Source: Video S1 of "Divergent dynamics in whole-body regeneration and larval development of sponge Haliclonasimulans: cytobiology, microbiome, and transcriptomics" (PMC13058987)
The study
The authors dissociate adult sponge tissue mechanically through 50 µm mesh, let the cells re-aggregate in seawater into clusters called primmorphs, and follow the clusters in culture dishes at room temperature. They compare this whole-body regeneration with larval development of the same species, using morphology, microbiome and transcriptome data.

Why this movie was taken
It is part of the basic description of the last primmorph stage they define, the functional primmorph, the stage they identify by an aquiferous system (the sponge's water canal system). It appears to be a transmitted-light microscope view of one living primmorph, in a single panel, with no stain or fluorescent marker mentioned. The red text and the dashed red arrow were added by the authors; they are their interpretation, not part of the specimen. No clock or scale bar is visible in the frames supplied, and frame interval, playback speed and magnification are not stated. Some of the 179 frames are repeats (about 135 distinct).

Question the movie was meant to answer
Is there any movement of material in or around the primmorph, and if so where, in which direction, and is it steady or intermittent?

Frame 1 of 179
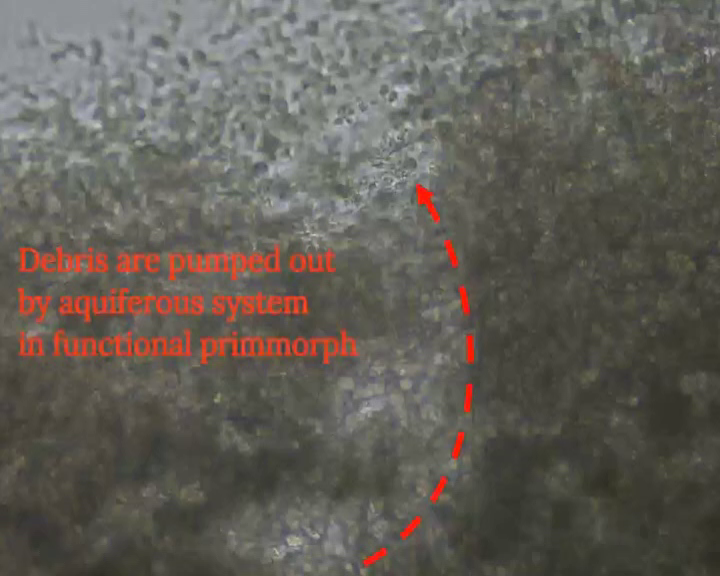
This primmorph is a sponge body rebuilt by cells that were torn apart, found one another again in seawater and sorted into tissue. In sponges generally, choanocytes, collared cells grouped in chambers, beat their flagella to draw water through small inlets, and flat pinacocytes line the canals that carry it out through an osculum. The same current brings food and oxygen and removes waste, without muscle or a heart. A working current would mean that re-aggregated cells have joined chambers and canals into one conducting path, which cell clumping alone would not achieve.

Here the cell mass is dense enough to block most of the transmitted light, and it thins at its margin into loosely scattered rounded bodies, probably single cells and debris, with open seawater beyond. A paler tract curves through the dense tissue and opens toward a bright, granule-filled gap near that margin. It is probably a canal lumen, but a thinner part of the aggregate would also pass more light. The authors' arrow follows this tract outward; that is their reading. Individual choanocytes and flagella cannot be resolved, and one frame cannot show flow. Grains travelling along the tract while neighbouring tissue stays put would support pumping; jitter in place would suggest Brownian motion.

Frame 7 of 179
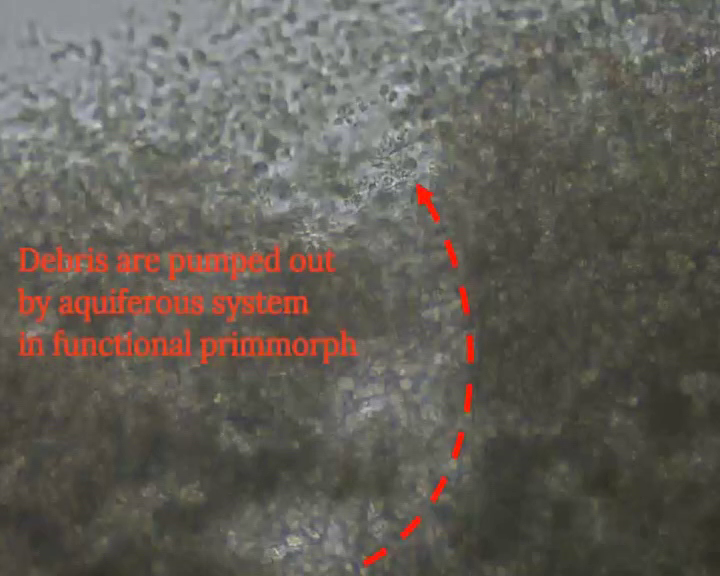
The primmorph does not visibly change over this short run of frames. Its dense tissue holds its outline, the paler tract keeps its width, and the granules in the gap at the tract's outer end keep essentially the same arrangement, with no grain that can be followed outward. Any differences among them are no larger than the flicker between neighbouring frames.

This neither shows nor rules out pumping, because the real time covered is unknown and video compression could hide small grains moving through dark tissue. Choanocytes could be driving clear water that carries nothing visible, or flow could be slow or paused.

The stillness does give a useful reference. The rounded bodies along the margin also stay in place, so they are probably settled on the dish or loosely attached, and neither stage drift nor a contraction of the whole body is under way. Grains that later move against this background would be carried by a local current.

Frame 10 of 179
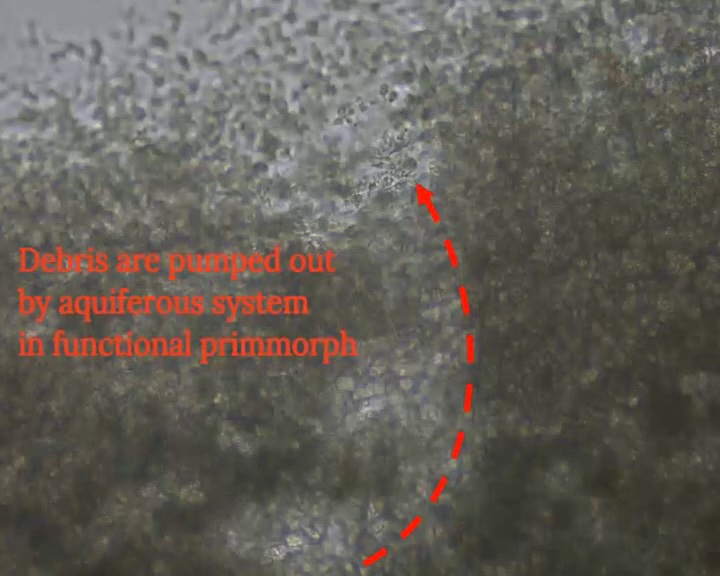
The primmorph gives a first hint of transport inside the presumed canal. A small dark grain, faint in the tract's middle stretch at the start of this interval, lies one to two cell diameters nearer the outlet one frame later and then stays there. A single step is weak evidence, and its later stillness means little because many frames are repeats, but the step is along the tract and outward, as a current driven by choanocytes would carry debris.

The granules in the gap at the tract's outer end keep their arrangement, and the rounded bodies packed within the paler stretches hold their positions while the grain shifts past them. They are therefore probably cells of the canal's wall or roof, or a thinner layer of the aggregate, with any lumen above or below them. Fine texture also changes in the dense tissue beside the tract, without displacement, which fits compression. If the grain is found still farther out, the case for pumping becomes much stronger.

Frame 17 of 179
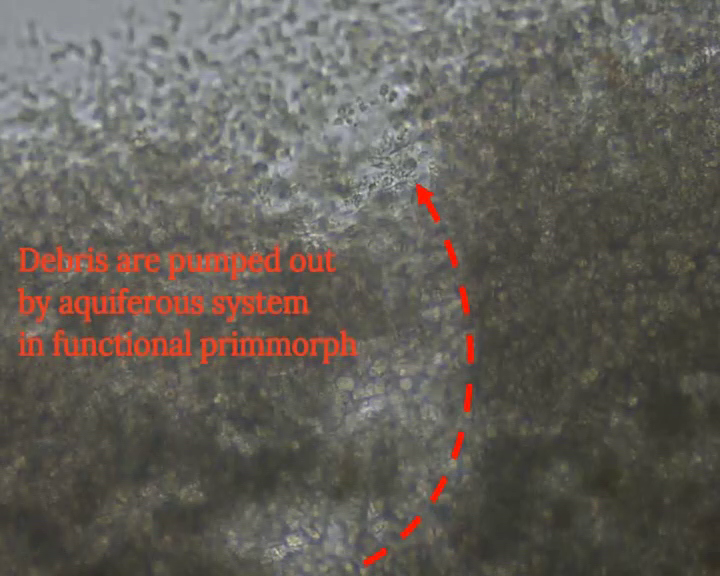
The primmorph has probably carried a grain along most of the outer half of its canal. The small dark grain seen in the tract's middle stretch is gone from there, and a faint one lies just inside the outlet by the end of the interval. If they are the same grain, it covered more than ten cell diameters in seven frames. It cannot be followed continuously between, so the match is an inference, but both positions lie on the tract and the displacement is outward, as flow driven by choanocytes would give. Brownian motion would not carry a grain so far in one direction.

The tissue on either side neither contracts nor shifts, so squeezing of the body is not what moved it. Granules in the gap, including the small dark cluster nearest the margin, keep their grouping. The rounded bodies in the paler middle of the tract become more distinct in the same places, while dense tissue elsewhere also gains detail, so that is a compression change. Their fixed packing fits cells of the aggregate with debris passing above or below them.

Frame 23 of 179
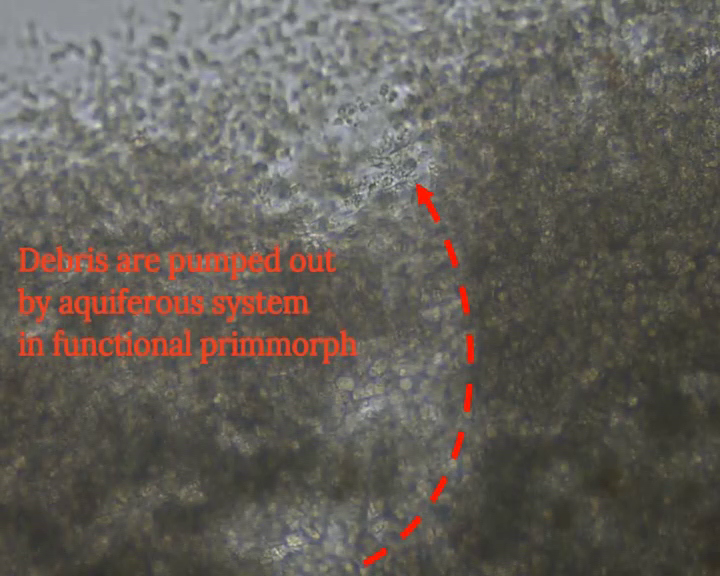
The primmorph pumps debris out of its canal. A dark grain that starts just inside the outlet lies beyond the arrowhead by frame 20 and among the larger granules nearer the margin by frame 23, about ten cell diameters farther out. Because the body and its loose marginal cells hold their places, a local stream must be carrying it, most simply one driven by choanocytes inside. Brownian motion would not give such a long straight path, and although a swimming microbe could, the route matches the canal. The apparent halt between frames 20 and 22 is not a reliable pause, because repeated and compressed frames can hold a small object still.

At the canal's inner end a second, fainter grain has come into view and shifts slightly along the tract. The granules in the gap keep their grouping as the first grain goes by, so they are probably stuck to cells or matrix or lie at another depth, and they do not mark the speed of the stream.

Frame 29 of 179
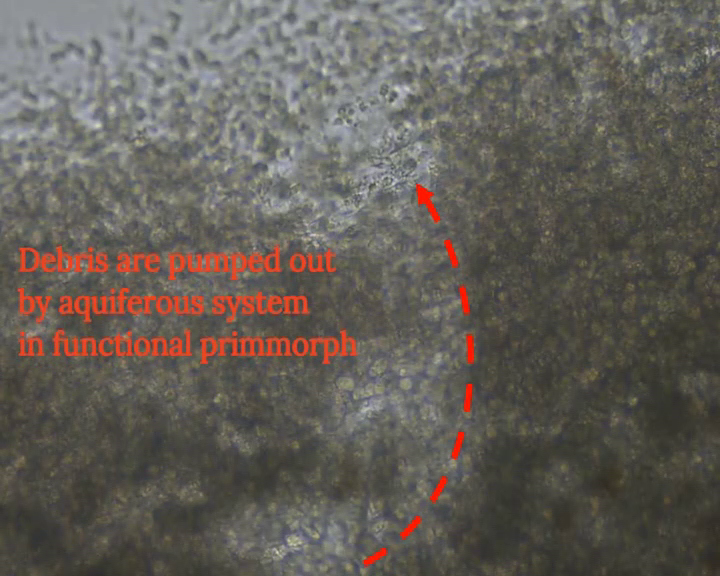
The primmorph's outflow loses speed as it leaves the body. The dark grain jumps outward past the larger granules by frame 24, then moves only a few cell diameters more among the scattered marginal bodies by frame 29. A stream confined in a canal and released into open water would slow in this way as it spreads, and the slowing suggests that no bulk current in the dish is doing the carrying.

At the canal's inner end the second grain also advances along the tract toward the outlet, by less than half a cell diameter per frame. Two grains moving along the same route in the same direction favour directed flow from choanocytes over Brownian jostling or independently swimming microbes.

The outer granule cluster, the rounded bodies along the tract and the loose cells at the margin all keep their places, so the body is neither contracting nor visibly remodelling its canal. The finest granules at the outlet look slightly regrouped, but compression could account for that.

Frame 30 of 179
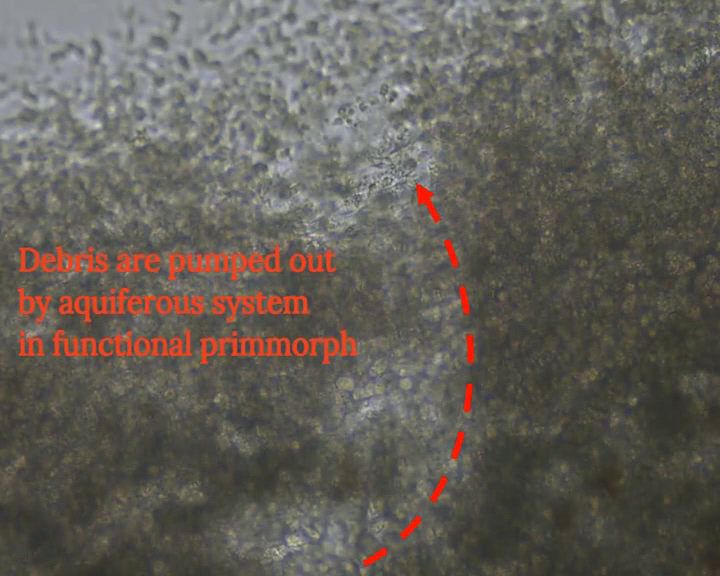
The primmorph changes very little across this single step. The grain near the canal's inner end moves slightly farther along the tract, and the one already expelled shifts slightly among the bodies at the margin. Both continue the slow motion of the previous interval, so the stream driven by choanocytes is probably still running, but one step adds little.

In the dense tissue beside the tract, individual rounded cells and small pigmented clusters keep the same neighbours and positions. Only their sharpness differs, which fits compression and not cell movement. The tissue bordering the tract also stays put, so the presumed canal is neither widening nor narrowing.

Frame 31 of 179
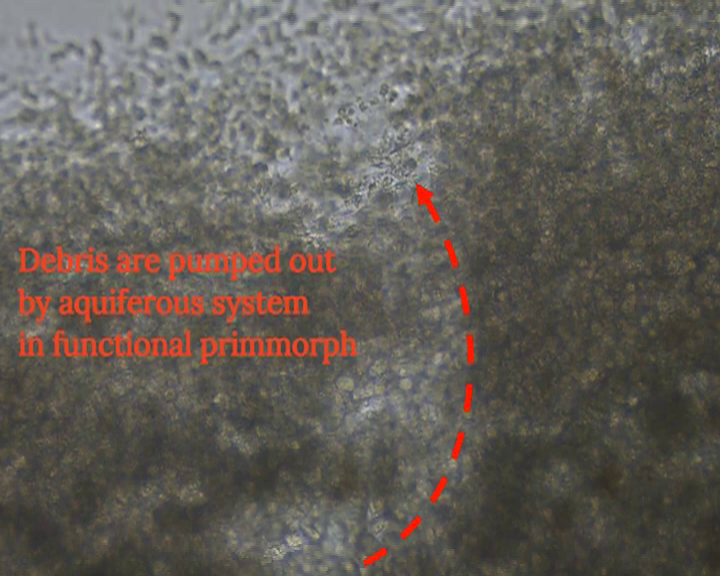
The primmorph's tissue stays in place across this step. Rounded cells in the dense mass keep the same neighbours while their texture changes almost everywhere at once, which fits a compression refresh and not contraction or cell migration.

Near the canal's inner end, a small angular pale body is sharper, but it was already there before the step and has the same neighbours. It is probably a fixed cell or lodged fragment. The drifting grain nearby lies close to where it was one frame earlier, as does the expelled grain at the margin, so no outward step can be claimed in this interval.

At the outer end the finest granules look regrouped while the larger cluster toward the margin stays put. That could be loose debris stirred by the stream from the choanocytes, or several frames of suppressed movement shown at once, or only a change in rendering.

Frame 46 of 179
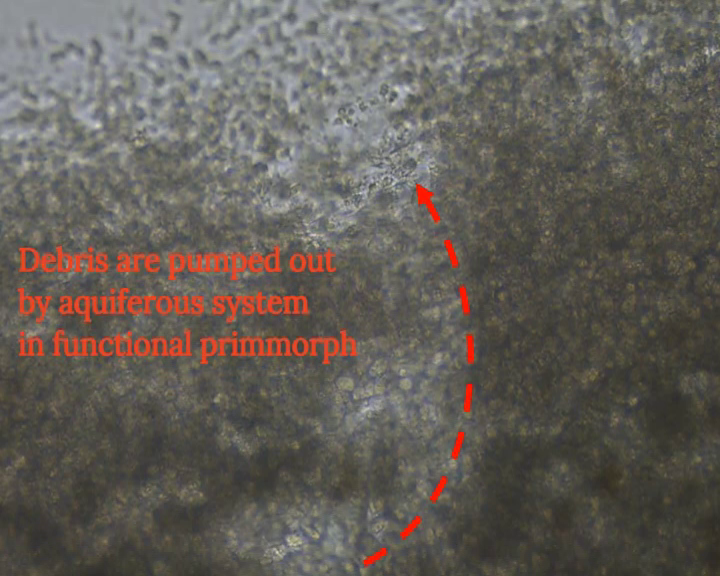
The primmorph's canal carries a grain slowly through its inner part. The dark grain near the inner end advances along the tract by four or five cell diameters over this interval, about a third of a diameter per frame, toward the outlet and past rounded cells that do not move. Its path is smooth in direction, which fits flow driven by choanocytes and not Brownian jostling. The grain expelled earlier is meanwhile creeping outward among the marginal bodies, so material leaves the outlet and keeps going instead of returning.

The small angular pale body stays beside the same neighbours as the grain goes by, so it is a fixed cell or lodged fragment. The contrast between it and the grain shows that the stream moves only loose material.

At the outer end the finest granules look slightly rearranged, while the larger cluster nearer the margin keeps its pattern. A small ring-shaped body in dense tissue becomes clearer without moving, so some changes are only in visibility.

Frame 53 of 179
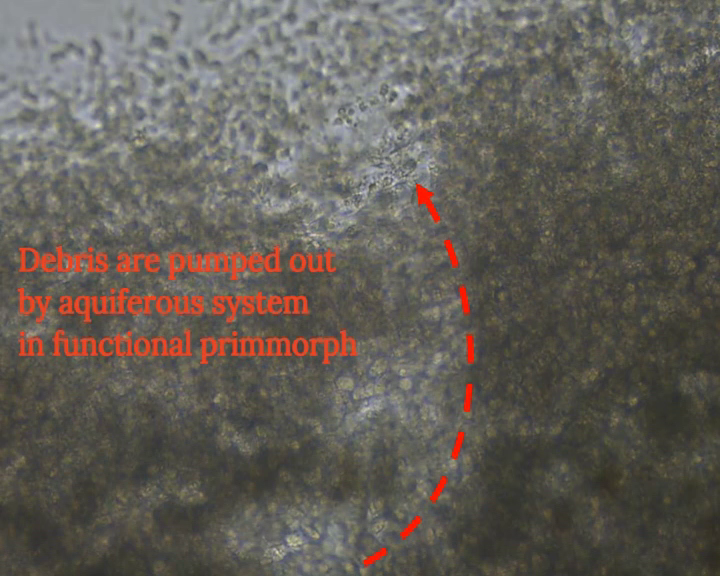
The primmorph keeps moving debris along the inner part of its canal. The dark grain advances another two to three cell diameters toward the bend of the tract, close by the angular pale body, which stays where it was. A second, fainter grain has come into view behind it at the inner edge of the field and shifts the same way. Grains following one another along one route fit a sustained stream from the choanocytes better than a lone swimming microbe. The earlier expelled grain continues to creep outward at the margin.

The rounded cells along the canal and the larger granule cluster near the margin hold their places, so the body is neither contracting nor visibly changing the canal's width. In dense tissue well away from the canal, cell outlines, including the small ring-shaped body, sharpen without changing neighbours, which is a change in visibility and not migration. The finest granules at the outlet differ slightly in pattern, but none takes a path of its own.

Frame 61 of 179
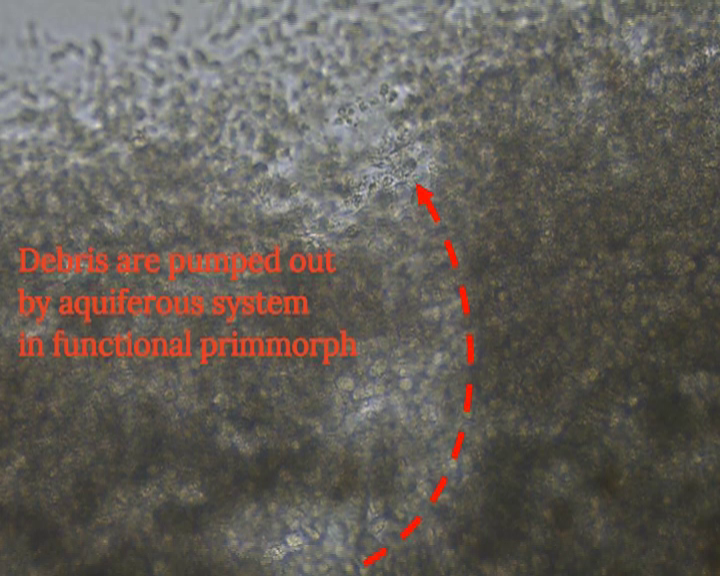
The primmorph carries its leading inner grain round the bend of the canal and up toward the tract's middle stretch. The grain gains four or five cell diameters in the seven frames before the texture refresh, somewhat faster than before, and the fainter one behind it follows in the same direction. Faster movement nearer the outlet is what joining side canals or a narrower lumen would cause, if choanocytes along the way feed one common stream. The expelled grain reaches the edge of the field at the margin and leaves it.

The rounded cells in the dense tissue keep their neighbours through the broad change in texture in the last step, which resembles the one at frame 31 and is probably a compression refresh, not a pulse of pumping. The angular pale body near the inner end stays in place, so it is a fixed cell or lodged fragment. The finest granules at the outlet change pattern slightly while the larger cluster nearer the margin holds.

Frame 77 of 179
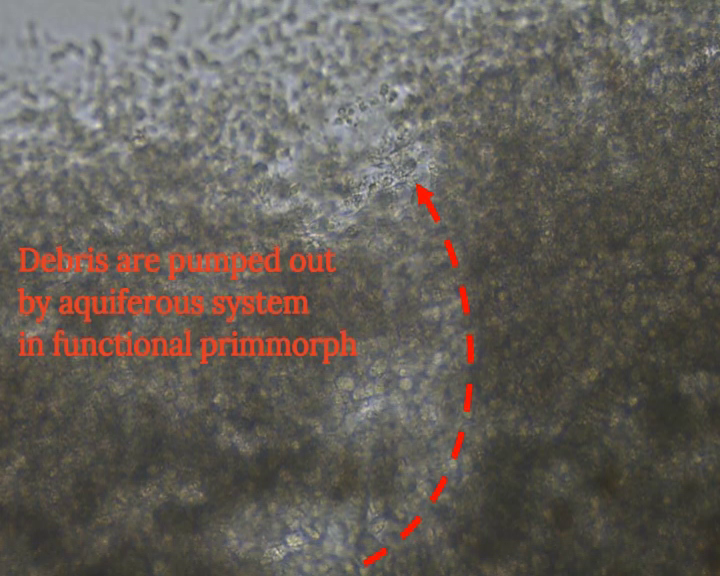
The primmorph shows no moving grain for most of this interval, then carries one outward through the middle of its canal. A distinct dark grain appears in the middle stretch around frame 71, seems to hold there, and takes two outward steps in the last two frames. A fainter one is farther in by the end. Whether the first is the grain last seen at the bend cannot be told, because the refresh and a run of nearly static frames lie between. That run also means the apparent halt cannot be read as a pause in pumping. The outward steps fit the current from the choanocytes already seen.

The rounded cells in the same stretch hold their places as the grain passes, and the angular pale body near the inner end is still beside the same neighbours, so both are fixed. The body does not contract and the canal does not widen. At the outer end the finest granules form a slightly different pattern, while the larger granules nearer the margin hold theirs.

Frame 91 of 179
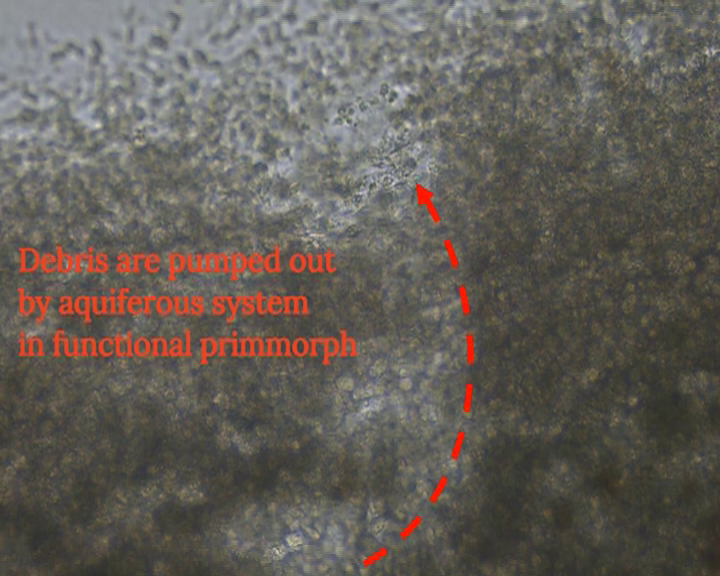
The primmorph pumps debris along the outer half of its canal and out of the outlet. A dark grain starts in the middle stretch and travels outward past the fixed rounded cells to lie just beyond the outlet at the end, more than a dozen cell diameters in fourteen frames. A fainter grain follows the same route some distance behind. At roughly one cell diameter per frame, this is several times faster than grains moved in the inner part of the canal. Two grains on one path in one direction, with the body still, are hard to explain by Brownian motion or swimming microbes, so a current driven by choanocytes is the best reading, although the flagella themselves are not visible.

The faster passage here suggests that the lumen is narrower or that more water has joined it. Beside the arrowhead the finest granules also regroup slightly, while larger granules nearer the margin hold.

The broad texture changes at frames 31, 61 and 91 are evenly spaced while cells keep their neighbours, so they are almost certainly encoding and not rhythmic pumping.

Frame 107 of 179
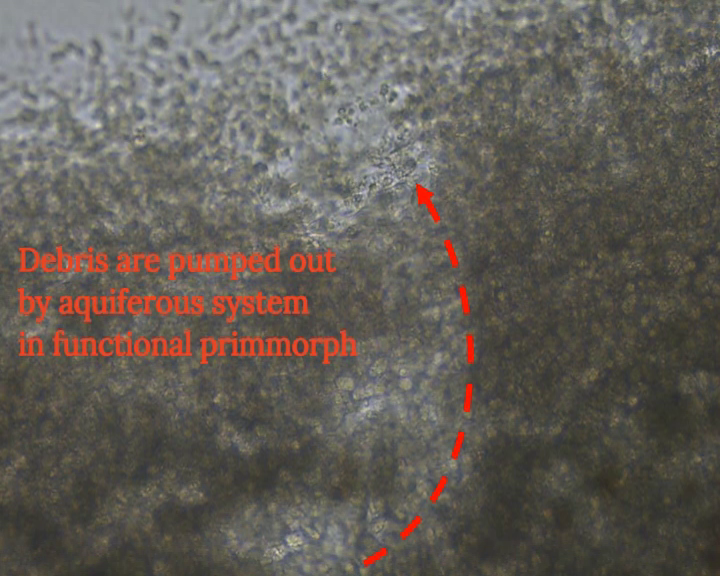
The primmorph expels two grains through its outlet in quick succession. The first crosses the gap, passes the larger granules nearer the margin by frame 98 and then slows sharply, drifting sideways among the scattered marginal bodies. The second follows and, from frame 98 to 101, runs on past them, then slows farther out. A confined stream spreading into open water would slow in this way, and the different end points suggest that the emerging jet fans out. Choanocyte-driven outflow therefore explains both the common path within the canal and the spread beyond it.

The larger granules keep their pattern while grains go by, so they are probably attached or lie at another depth. The fine debris beside the arrowhead changes only slightly and does not clear from the outlet, so much of it is probably held there while looser grains pass. In dense tissue beside the outlet cells vary in sharpness without changing neighbours, and the rounded bodies along the canal stay put, so the body neither contracts nor reshapes the canal.

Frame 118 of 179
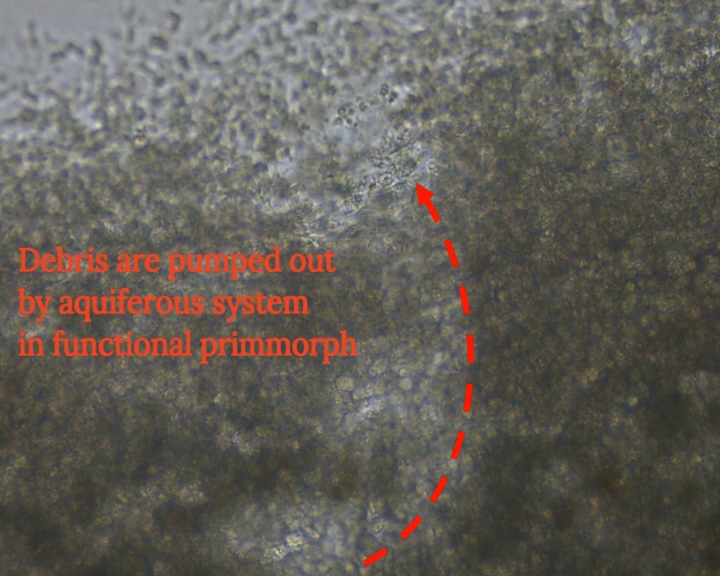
The primmorph's two expelled grains keep moving slowly away from the outlet. One drifts sideways among the marginal bodies and the other creeps outward to the edge of the field, both far slower than they crossed the gap, so the outflow has largely spent itself there. Meanwhile a fresh grain enters at the canal's inner end and advances along the tract by several cell diameters in the last frames. Supply at one end and release at the other fit a continuing stream from the choanocytes, with grains arriving singly.

Beside the arrowhead, the fine debris changes in small steps while larger granules just nearer the margin keep their pattern, and the patch stays about equally filled. Most of these grains are probably caught there and stirred by the passing water, although Brownian motion or motile microbes could add to it. The rounded bodies along the canal stay put, so neither contraction nor drift of the whole body explains the movement.

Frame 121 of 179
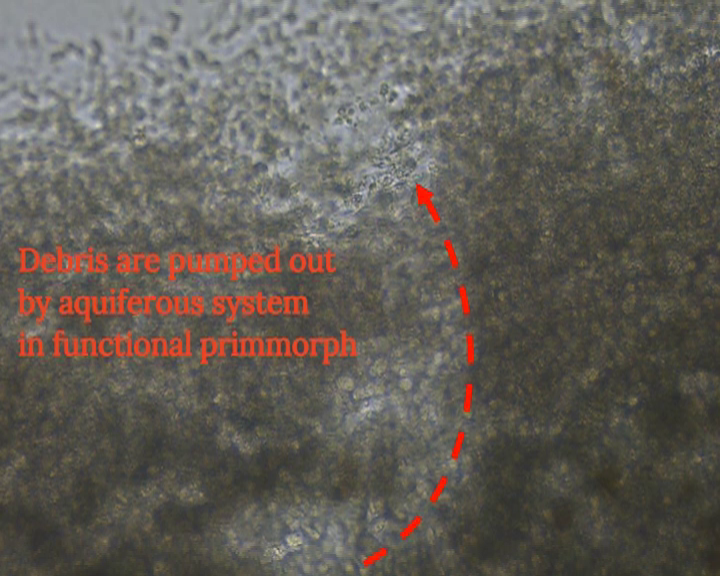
The primmorph shows no new outward passage over these few frames. The grain drifting among the marginal bodies hardly moves, and nothing can be followed through the canal, which is too short a gap to call a pause in pumping by the choanocytes.

Cells in the dense tissue keep the same neighbours while their texture softens almost everywhere in the last step. This falls on the 30-frame spacing noted at frames 31, 61 and 91, so the repeating change is encoding and not a pumping rhythm. The rounded bodies along the presumed canal also blur together without moving, so they have not been swept away. At the outer end the fine grains beside the arrowhead look slightly regrouped, while the larger granules nearer the margin keep their pattern. Part of that difference coincides with the refresh, so it adds little.

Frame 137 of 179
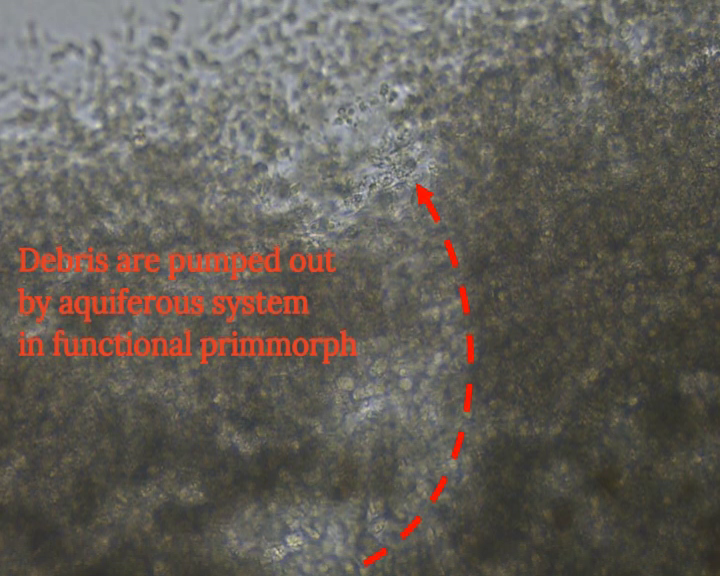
The primmorph shows no grain passing along its canal in this interval. That need not mean that the choanocytes have stopped: grains have come singly and at irregular intervals, so clear water may be flowing without a tracer, and the frames are also nearly static after the refresh.

At the very end a small dark grain appears beside the outlet, at the tissue edge bordering the gap on the side away from the arrowhead. One or two frames give it no dependable direction yet.

In dense tissue away from the canal, cells regain some sharpness and keep their neighbours, so detail is returning after the softening at frame 121 and no cells are migrating. Rounded bodies along the canal also become clearer in place. The fine debris beside the arrowhead differs slightly, but part of that may be returning sharpness, and the larger granules nearer the margin hold their pattern. The body neither contracts nor changes its canal's width.

